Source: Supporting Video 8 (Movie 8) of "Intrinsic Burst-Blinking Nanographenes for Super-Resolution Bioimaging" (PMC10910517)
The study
The authors synthesise a water-compatible nanographene dye, DBOV-OTEG, and test it for single-molecule localization microscopy (SMLM), which builds an image by locating single emitters that switch between fluorescent and dark states over time.

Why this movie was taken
It is one of a series in which labelled amyloid fibrils are imaged in air and in aqueous solutions from pH 1 to 13; this one is labelled pH 13. There are no cells: the sample is fibrils of the peptide Aβ1–42, with DBOV-OTEG attached by physisorption. Single greyscale panel; bright signal is DBOV-OTEG fluorescence. The frames appear to be camera images rather than the reconstructed SMLM image, though the paper does not say so for this file. The printed clock runs from 0.00 to 5.00 s over 101 frames, about 50 ms apart, matching the 50 ms exposure given. Scale bar 2 µm.

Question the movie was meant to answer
How does the fluorescence of the dye along the fibrils behave over time in a strongly alkaline solution?

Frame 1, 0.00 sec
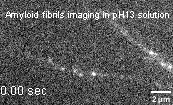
Two Aβ1–42 amyloid fibrils, or thin bundles of them, still hold fluorescent DBOV-OTEG at pH 13. In such fibrils, as known from other work, peptides stack as β-strands across the long axis, making a filament roughly 10 nm wide, far below what this camera image can resolve. DBOV-OTEG pairs a flat aromatic core with glycol chains that make it water-compatible. It sits on the fibril without a covalent bond, probably through hydrophobic and aromatic contacts. Each dye should switch between emitting and dark states, so a fibril is mapped from the molecules that happen to be on.

Strong alkali tests both partners: it deprotonates lysine and tyrosine, leaving the peptide strongly negative, and can dissolve Aβ aggregates. The movie asks whether the dye still emits, blinks and stays attached.

At this instant one fibril emits almost continuously over about 8 µm, with its strongest clusters toward the end that leaves the field. The other, a gently bent path of about 10 µm, shows separate spots joined by faint signal. This unevenness could reflect which dyes are on, uneven dye loading or bundle thickness, or gaps in the fibril; one 50 ms exposure cannot separate these.

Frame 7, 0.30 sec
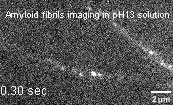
DBOV-OTEG is fluctuating site by site while both fibrils keep their paths, which is what switching by dyes held on a stationary scaffold would produce. On the bent fibril, a site just beyond the brightest spot is weak at first, more than doubles by 0.15 s and is still strong at 0.30 s, while the patch near its far end dims. The dip between those two peaks is close to the noise, so no dye has yet clearly gone dark and returned; an onset like this could be a bound dye leaving a dark state or a new dye binding.

The brightest sites on both fibrils stay on throughout, so momentary switching alone does not explain the uneven signal noted earlier. They probably hold several dyes, or ones with long on-times. A spot that lights up from 0.20 s lies roughly in line with the straighter fibril, which may therefore reach about 10 µm, beyond the 8 µm first visible. Nothing here indicates that alkali is dissolving the fibrils, but 0.3 s is a brief test.

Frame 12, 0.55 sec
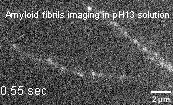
DBOV-OTEG's emission is being redistributed along both fibrils as some sites switch off and others switch on, while the scaffolds hold their paths. The brightest site on the bent fibril is still strong at 0.35 s, drops to near background by 0.40 s, and returns at 0.55 s. So abrupt a loss suits one or a few dyes entering a dark state better than many dyes bleaching independently. The return suggests reversible switching, though dye exchange or a neighbouring dye could do the same. My earlier idea that the steadiest sites hold several dyes or long-lived emitters is therefore weakened for this one.

The spot in line with the straighter fibril fades to under half by 0.40 s without going fully dark, then flares at 0.50 and 0.55 s, strengthening the case that this fibril extends there. That fibril's brightest site, toward the field edge, also loses about half its signal in one exposure, at 0.55 s, as a dye about 2 µm away, midway along the fibril, lights up. Dyes near the bent fibril's far end now reveal a faint continuous stretch, so some apparent gaps were dark dye rather than missing fibril.

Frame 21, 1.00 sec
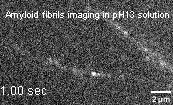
DBOV-OTEG keeps cycling between strong and weak emission at the same places on the fibrils, so its labelling survives the first second recorded at pH 13. On the bent fibril, the site that was brightest at the start flares at 0.60 s, falls to about half or less from 0.65 to 0.75 s, recovers from 0.80 s and is the brightest emitter at 1.00 s. The spot in line with the straighter fibril weakens by 0.70 s without going fully dark, is strong again at 0.75 and 0.80 s and is down to about half by 1.00 s. Such recurrence is hard to explain by bleaching alone. In other work, related nanographenes of the DBOV family blink without special buffers (PMC8283754), so intrinsic dark states are a plausible cause, but repeated binding at a favoured site remains possible.

The dye midway along the straighter fibril that lit at 0.55 s is still bright at 0.70 s and lost in the faint signal from about 0.80 s; that could be a longer dark state, bleaching or detachment. The site toward the field edge that dimmed at 0.55 s has not recovered. Both fibrils keep their paths, with no visible breakup.

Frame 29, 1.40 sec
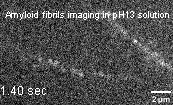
DBOV-OTEG at one site on the bent fibril now gives the clearest switching so far. It is bright at 1.00 s, fades into the faint fibril signal at 1.05 s, is fully back one exposure later at 1.10 s, drops out again for the single exposure at 1.30 s, returns at 1.35 s and is dark again at 1.40 s. The quick returns to one place favour a bound dye moving in and out of a dark state, although rapid rebinding or a second dye within the blur could look the same.

Elsewhere, a dye near the bent fibril's far end flares at 1.10 and 1.15 s and is largely gone by 1.20 s, marking a stretch that is otherwise nearly dark. On the straighter fibril, the brightest emitter of 1.00 s weakens after 1.10 s while a dye midway along emits from 1.20 s and dominates at 1.40 s, within about 0.1 µm of the place that lit at 0.55 and 0.70 s. The spot in line with this fibril goes fully dark from 1.30 s. With different sites active and both paths unchanged, this is probably independent switching rather than one dye sliding along the fibril. Overall emission shows no clear decline.

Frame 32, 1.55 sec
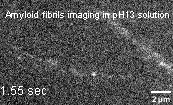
DBOV-OTEG on the bent fibril is now giving the sparse emission that localization needs: one compact emitter stands out while its neighbours go dim. This site, near background at 1.40 s, shows weakly at 1.45 and 1.50 s and is the fibril's brightest point at 1.55 s, as the spots on either side fade. The gradual rise need not mean a slow transition: a dye switching within a 50 ms exposure, or having several short on-periods, would also give intermediate signal.

On the straighter fibril, the emitter that dominated at 1.40 s, on since 1.20 s, halves by 1.45 s and is lost in the surrounding glow by 1.50 s, so this burst lasted about five exposures. Near the bent fibril's far end, a weak emitter appears by 1.55 s about 0.7 µm to one side of the stretch that lit earlier, too far for blur, so it may sit on a second strand or on the surface. Dyes toward the field edge stay bright, probably as overlapping emitters that would be harder to localize individually. Both paths persist, again without visible fibril breakup.

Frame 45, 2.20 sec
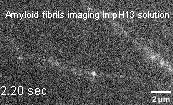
DBOV-OTEG at the isolated site on the bent fibril goes through a long emission burst and then a partial dip. It is very bright from 1.60 to 1.95 s, weaker at 2.00 and 2.05 s, down to about a third of its burst level at 2.10 and 2.15 s, and clearly back at 2.20 s. Because it stays above its earlier dark level, the dip suits brief off-periods within each exposure, or one of several dyes switching, better than a single long dark state; rebinding remains possible. The recovery argues against bleaching.

Other dyes emit far more briefly: the recurring site midway along the straighter fibril peaks at 1.65 s, is off at 1.75 s and flashes again only at 1.85 s, while one toward the bent fibril's end stands out at 1.90 s. Such a spread could arise from random switching alone, or from different binding environments; longer bursts give more photons and so more precise localization. Toward the field edge a further site turns on by 2.15 s beside emitters that never go fully dark, supporting several overlapping dyes there. The weak off-axis emitter near the bent fibril's far end stays on since 1.55 s. Both fibrils keep their paths past 2 s.

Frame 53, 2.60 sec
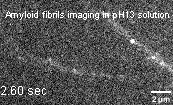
DBOV-OTEG switches independently on the two fibrils: within one 50 ms step, the isolated site on the bent fibril goes nearly dark while a site midway along the straighter one stays strongly on. The bent-fibril site emits through most of the interval, dipping at 2.35 s, then falls from clearly bright at 2.55 s to near the faint fibril level at 2.60 s. Because the other fibril keeps emitting strongly, a change in focus or excitation alone cannot explain this loss. Its earlier recoveries make another dark state likely, but bleaching or detachment cannot yet be excluded.

Midway along the straighter fibril, the recurring flash site lights again at 2.40 and 2.45 s, and from 2.50 s a much brighter emitter takes over about 0.27 µm away along the fibril and is strong in every exposure to 2.60 s. That step is smaller than the optical blur but well beyond the error in the spot centres, so it is probably a second, neighbouring dye, although one hop cannot be excluded. Together they light a stretch nearly dark at 2.20 s, so that gap was at least partly silent dye, not missing fibril. A dye toward the bent fibril's end flashes at 2.40 s where one flashed at 1.90 s. Neither fibril visibly breaks or changes course.

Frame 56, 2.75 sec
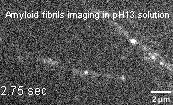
DBOV-OTEG on the bent fibril passes through a mostly dark moment and then resumes emitting at two separate sites. At 2.65 s the fibril shows only dim patches. At 2.70 s a mid-length dye and one near the end closer to the straighter fibril begin to show, and by 2.75 s both are compact and bright. The mid-length dye is not the isolated site that went dark at 2.60 s: it lies about 0.8 µm along the fibril, and that site stays off, so whether its loss is a dark state, bleaching or detachment is still open. The dye near the end, by contrast, lights for a third time at the position of the flashes at 1.90 and 2.40 s, which fits a bound dye leaving dark states, or repeated binding at one favoured place.

The bright dye midway along the straighter fibril stays strongly on in every exposure since 2.50 s, a burst of about 0.3 s. At 2.70 and 2.75 s its spot broadens along the fibril and its centre shifts slightly toward the earlier flash site, so that neighbour is probably emitting too, though display saturation limits the reading. Both fibrils keep their paths.

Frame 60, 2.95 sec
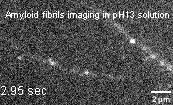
DBOV-OTEG midway along the straighter fibril continues an unusually long burst, strongly on in every exposure from 2.50 to 2.95 s, about 0.5 s, without travelling along the fibril. It may be a dye with a long on-time or several close dyes taking turns. Its spot is compact at 2.80 s and broader again at 2.90 s, which would fit the neighbouring flash site switching, though saturation and noise still limit that reading.

On the bent fibril, the mid-length dye has also stayed on in every exposure since 2.70 s. The dye at the end nearer the straighter fibril is lost by 2.80 s, returns weakly at 2.90 s and is gone again at 2.95 s, so its first loss was probably a dark state or exchange. Toward the opposite end, the diffuse emission gives way to a more distinct site, and beyond it the weak emitter on since 1.55 s brightens at 2.90 and 2.95 s. It sits about 0.7 µm off the line of the bent fibril, so it need not belong to the same filament.

Near the straighter fibril's field-edge cluster, weak signal repeatedly extends sideways, possibly from a short crossing fibril or a splayed bundle. Both main paths persist.

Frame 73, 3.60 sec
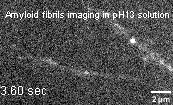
DBOV-OTEG midway along the straighter fibril is still strongly emitting about 1.1 s after this burst began, far longer than the one- or two-exposure flashes seen elsewhere, with no off period. Its spot stretches along the fibril at 3.15 to 3.30 s, its centre shifting by only about 0.1 µm at most and toward the earlier flash site, and is compact again by 3.40 s, which favours a neighbouring dye switching on over one dye sliding. A small dye cluster, or a binding environment that suppresses dark states, could sustain such a burst.

It is not alone. The bent fibril's mid-length dye has stayed on in every exposure since 2.70 s; it varies in brightness, peaking at 3.50 s, and is still well above the fibril's faint signal at 3.60 s. A site toward the field edge held a burst from about 2.10 to 3.55 s before dimming. Long bursts therefore occur at several sites. The bent fibril's weak, nearly continuous signal now traces roughly 11–12 µm, slightly beyond my first estimate, so labelled fibril spans most earlier gaps.

The sideways signal near the field-edge cluster recurs in the same place, strengthening the case for a short crossing or attached fibril. Neither main fibril visibly breaks up.

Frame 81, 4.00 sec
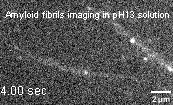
DBOV-OTEG is lighting two places away from the main fibril paths, suggesting that the scaffolds are not simple single filaments. Beside the field-edge cluster, where sideways signal recurred, an emitter that faded at 3.65 s is back by 3.75 s and stays on to 4.00 s, when it is most compact. It lies roughly 0.7 µm off the straighter fibril's axis, too far for optical blur, so its dye probably sits on a short attached or crossing fibril, or on a splayed strand.

At the bent fibril's far end, the weak off-axis emitter that came on near 1.55 s brightens at 3.85 s, while patchy signal from 3.85 to 3.95 s marks the outermost stretch of the main path about 1.2 µm away. The two do not lie on one line, so this could be a fork, a crossing fibril, a bundle coming apart or surface-bound dye; recurrent dye switching explains its appearance without new alkali damage.

The bent fibril's mid-length dye stays on throughout, dipping only at 3.95 s to about two thirds of its level. The straighter fibril's long burst now spans about 1.5 s, still with no off period seen.

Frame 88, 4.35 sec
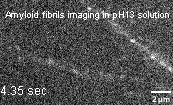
DBOV-OTEG on the side structure now shows how it joins the straighter fibril. At 4.10 and 4.20 s, weak signal bridges the off-axis emitter and the main path, which favours an attached or crossing fibril, or a splayed strand, over a dye stuck separately to the surface. The off-axis emitter itself is strong through 4.10 s, weakens from 4.15 s and is lost by 4.35 s, so the branch again becomes nearly invisible, probably through dye switching rather than detachment.

The straighter fibril's long burst has lasted about 1.9 s but weakens clearly at 4.35 s. A partial drop fits one member of a small cluster turning off, or a single dye going dark partway through the exposure.

The bent fibril's mid-length dye, on in every exposure since 2.70 s, is lost at 4.35 s after about 1.65 s, as another site about 1.2 µm away shows weakly. The spot in line with the straighter fibril fades by 4.25 s and flares again at 4.35 s. Both main paths persist.

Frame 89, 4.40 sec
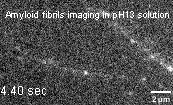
DBOV-OTEG at the bent fibril's mid-length site is back on after a single dark exposure: lost at 4.35 s, it is the fibril's brightest and most compact emitter at 4.40 s. The weak site about 1.2 µm away that showed during the gap has meanwhile sunk into the faint fibril signal. A return this fast to the same place favours a bound dye leaving a short dark state, with rebinding or a close neighbour still possible.

A dye also lights beyond the end closer to the straighter fibril. Averaged over the preceding exposures, the bent fibril's faint signal runs on to within about 0.4 µm of this place and points straight at it, so labelled fibril probably reaches there.

On the straighter fibril, the long-burst site weakens again but is not dark. A second partial drop leans toward a small cluster losing emitters one by one. The in-line spot falls to about half after one exposure, while dyes at the field edge brighten, so the dimming is local rather than a general loss.

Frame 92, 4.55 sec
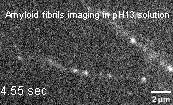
DBOV-OTEG at the straighter fibril's long-burst site recovers: after its dip at 4.40 s it holds an intermediate level at 4.45 and 4.50 s and is back at full strength at 4.55 s. My reading of a small cluster losing emitters one by one is therefore weakened; reversible switching within a cluster, or one dye with brief dark periods, fits better than stepwise bleaching. Closer to the field edge, one distinct emitter fades into diffuse signal by 4.55 s while the site at the edge itself stays bright, so the recovery is local.

On the bent fibril, the mid-length dye stays on at an unchanged level while a site about 1.1 µm away lights at 4.55 s. If this is the site that emitted weakly at 4.35 s, their simultaneous emission points to separate dyes rather than one hopping between sites. Another dye appears on the opposite side, nearly in line between the mid-length site and the end emitter. That end emitter has now persisted for four exposures on the line of the fibril's faint signal, which fits dye on its far tip. Both main paths persist.

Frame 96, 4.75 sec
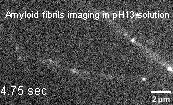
DBOV-OTEG along the middle of the bent fibril falls mostly dark, and it does so one site at a time. The mid-length dye and the site about 1.1 µm away are both bright at 4.60 s. By 4.65 s the neighbour has dropped to the faint fibril signal while the mid-length dye is weaker but distinct, and by 4.70 s that dye is lost too. Different off-times strengthen the case for separate dyes. The neighbour's site recovers only weakly by 4.75 s; its earlier return makes dark states likelier than bleaching.

Dye at the bent fibril's end has now emitted for eight exposures. From 4.55 s another emitter, partly hidden by the caption, persists about 2 µm off the straighter fibril. It may be surface-bound dye, a reminder that persistence alone does not prove fibril attachment; for the end emitter the stronger argument is that it lies on the line of the fibril's faint signal.

The straighter fibril's long-burst site and the field-edge cluster stay on, so the loss is local.

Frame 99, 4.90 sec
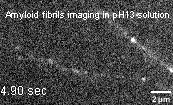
DBOV-OTEG on the two fibrils remains in contrasting states: the bent fibril stays mostly dim while dyes at the straighter fibril's long-burst site keep emitting. That site stretches along the fibril at 4.80 s, looks two-lobed at 4.85 s with a weaker emitter beyond it, and is compact and bright by 4.90 s. The stretch reaches toward the place of the flashes before 2.50 s, about 0.27 µm away, which strengthens the case for at least two neighbouring dyes, one switching briefly, over a single sliding dye. It may also explain why emission has lasted about 2.4 s with only partial dips.

The bent fibril's mid-length dye shows no strong recovery since 4.70 s. Such a pause is still compatible with a dark state, and bleaching or detachment remains possible. Weak patches nevertheless trace the bent path, so the fibril and some emitting dye persist.

The end emitter weakens slightly at 4.90 s after eleven exposures on; its place on the line of the fibril's faint signal makes it probably fibril-bound.

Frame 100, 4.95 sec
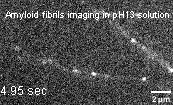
DBOV-OTEG on the bent fibril switches back on after the dim stretch that began near 4.70 s, so the labelling was mostly dark rather than lost. Within one exposure a compact emitter appears where there was almost no signal at 4.90 s, while a second site about 1.9 µm back along the fibril sharpens where dye emitted at 4.55 and 4.60 s. The first emitter is not the mid-length dye, which is about 0.8 µm away and still dark; it lies within 0.1 µm of the isolated site that went dark near 2.60 s. After about 2.3 s mostly dark, a return to the same place favours a long-lived dark state over bleaching, with fresh binding at a favoured site as the alternative.

Weak signal continues about 1.4 µm beyond the new emitter, along the path toward the end emitter, though in this exposure a dark gap of over 3 µm still separates them.

On the straighter fibril, the long-burst site weakens slightly as a dye about 1.2 µm away lights. Both fibrils keep their paths.

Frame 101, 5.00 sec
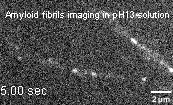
DBOV-OTEG is still switching site by site as the recording ends, with no visible sign that alkali has stripped the dye or broken the fibrils. On the bent fibril, the emitter that appeared at 4.95 s weakens while the one about 1.9 µm away holds or strengthens, so these dyes change independently. At the far end, a patch on the main path fades slightly while the long-lasting off-axis emitter about 1 µm away stays on; this fits dyes on the diverging lines seen near 4.00 s, but cannot tell a fork from a crossing fibril or surface-bound dye.

The straighter fibril's long-burst site brightens and stretches along the axis again, as expected if neighbouring dyes are on together; it has now emitted for about 2.5 s. Faint signal toward the end emitter may narrow the dark gap to about 2 µm, though it is close to noise.

Over 5 s at pH 13, repeated returns to fixed places favour reversible dark states, with dye exchange not excluded. The movie is too short to test slow fibril dissolution.

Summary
DBOV-OTEG marks Aβ1–42 fibrils without a covalent bond, and changing sets of emitters reveal different parts of each scaffold. Two fibrils or thin bundles kept their paths, with no measurable drift, for 5 s at pH 13, while the dye fluctuated site by site. On the bent fibril, the site bright at 0.00 and 1.55 s blinked until about 2.6 s, stayed mostly dark for about 2.3 s and lit again within 0.1 µm of the same place at 4.95–5.00 s. A mid-length site about 0.8 µm away emitted from 2.70 to 4.65 s with a single dark exposure, at 4.35 s. On the straighter fibril, a site that flashed repeatedly until 2.45 s gave way at 2.50 s to a much brighter neighbour about 0.27 µm away, which emitted to the end. Dye off the main axes revealed possible branches or crossings, and a late emitter beyond the bent fibril's visible end lies on the line of that fibril's faint averaged signal.

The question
Partly answered. DBOV-OTEG remains fluorescent on the fibrils and fluctuates strongly at fixed sites throughout 5 s at pH 13; the mean fibril signal above background is about the same in the last half second as in the first. The bent-fibril site seen at 0.00, 1.55 and 5.00 s shows long-term recurrence; losses and returns at 1.00–1.10 s and 4.30–4.40 s show how fast it can be. Reversible dark states fit best, but rebinding and neighbouring dyes remain possible. In the pH 7 and pH 11 movies of the series, fibril sites also flash at fixed places and are on for a similar fraction of exposures (about 20–23% in all three by one threshold), so nothing suggests a gross effect of alkali. One field per pH, shown on unknown display scales, cannot establish equal kinetics. For the parent dye DBOV, other work found no significant fluorescence change between pH 7 and 1 (PMC8283754); strong alkali was not covered there. Stability beyond 5 s is untested.

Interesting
1. A weak emitter near the bent fibril's far end stays on from 1.55 to 5.00 s, about 0.7 µm off the main path, whose own outer stretch lights at 0.55, 1.10 and 4.70 s. It could be a fork, a crossing, a splayed strand or surface-bound dye. I am confident it is off the main line, but not of the cause. Correlated atomic force or electron microscopy would distinguish these.

2. One straighter-fibril site emits for 2.5 s, and two others hold bursts of about 1.5 s (2.10–3.55 s toward the field edge; 2.70–4.30 s on the bent fibril), while other sites flash for one or two exposures. The longest-burst spot stretches toward the earlier flash site at 4.85 and 5.00 s, so I am fairly sure at least two dyes contribute there. Whether long bursts reflect clusters or a binding environment that suppresses dark states is open; sparser labelling, fitted spot positions and polarization could test this.

3. Weak, diffuse emission persists along the straighter fibril between spots (1.55, 4.55 s). It might be dyes switching or exchanging within an exposure, or many weak emitters on a bundle. I am confident of the signal, unsure of its cause. Millisecond imaging, plus washing out free dye, would separate exchange from switching.

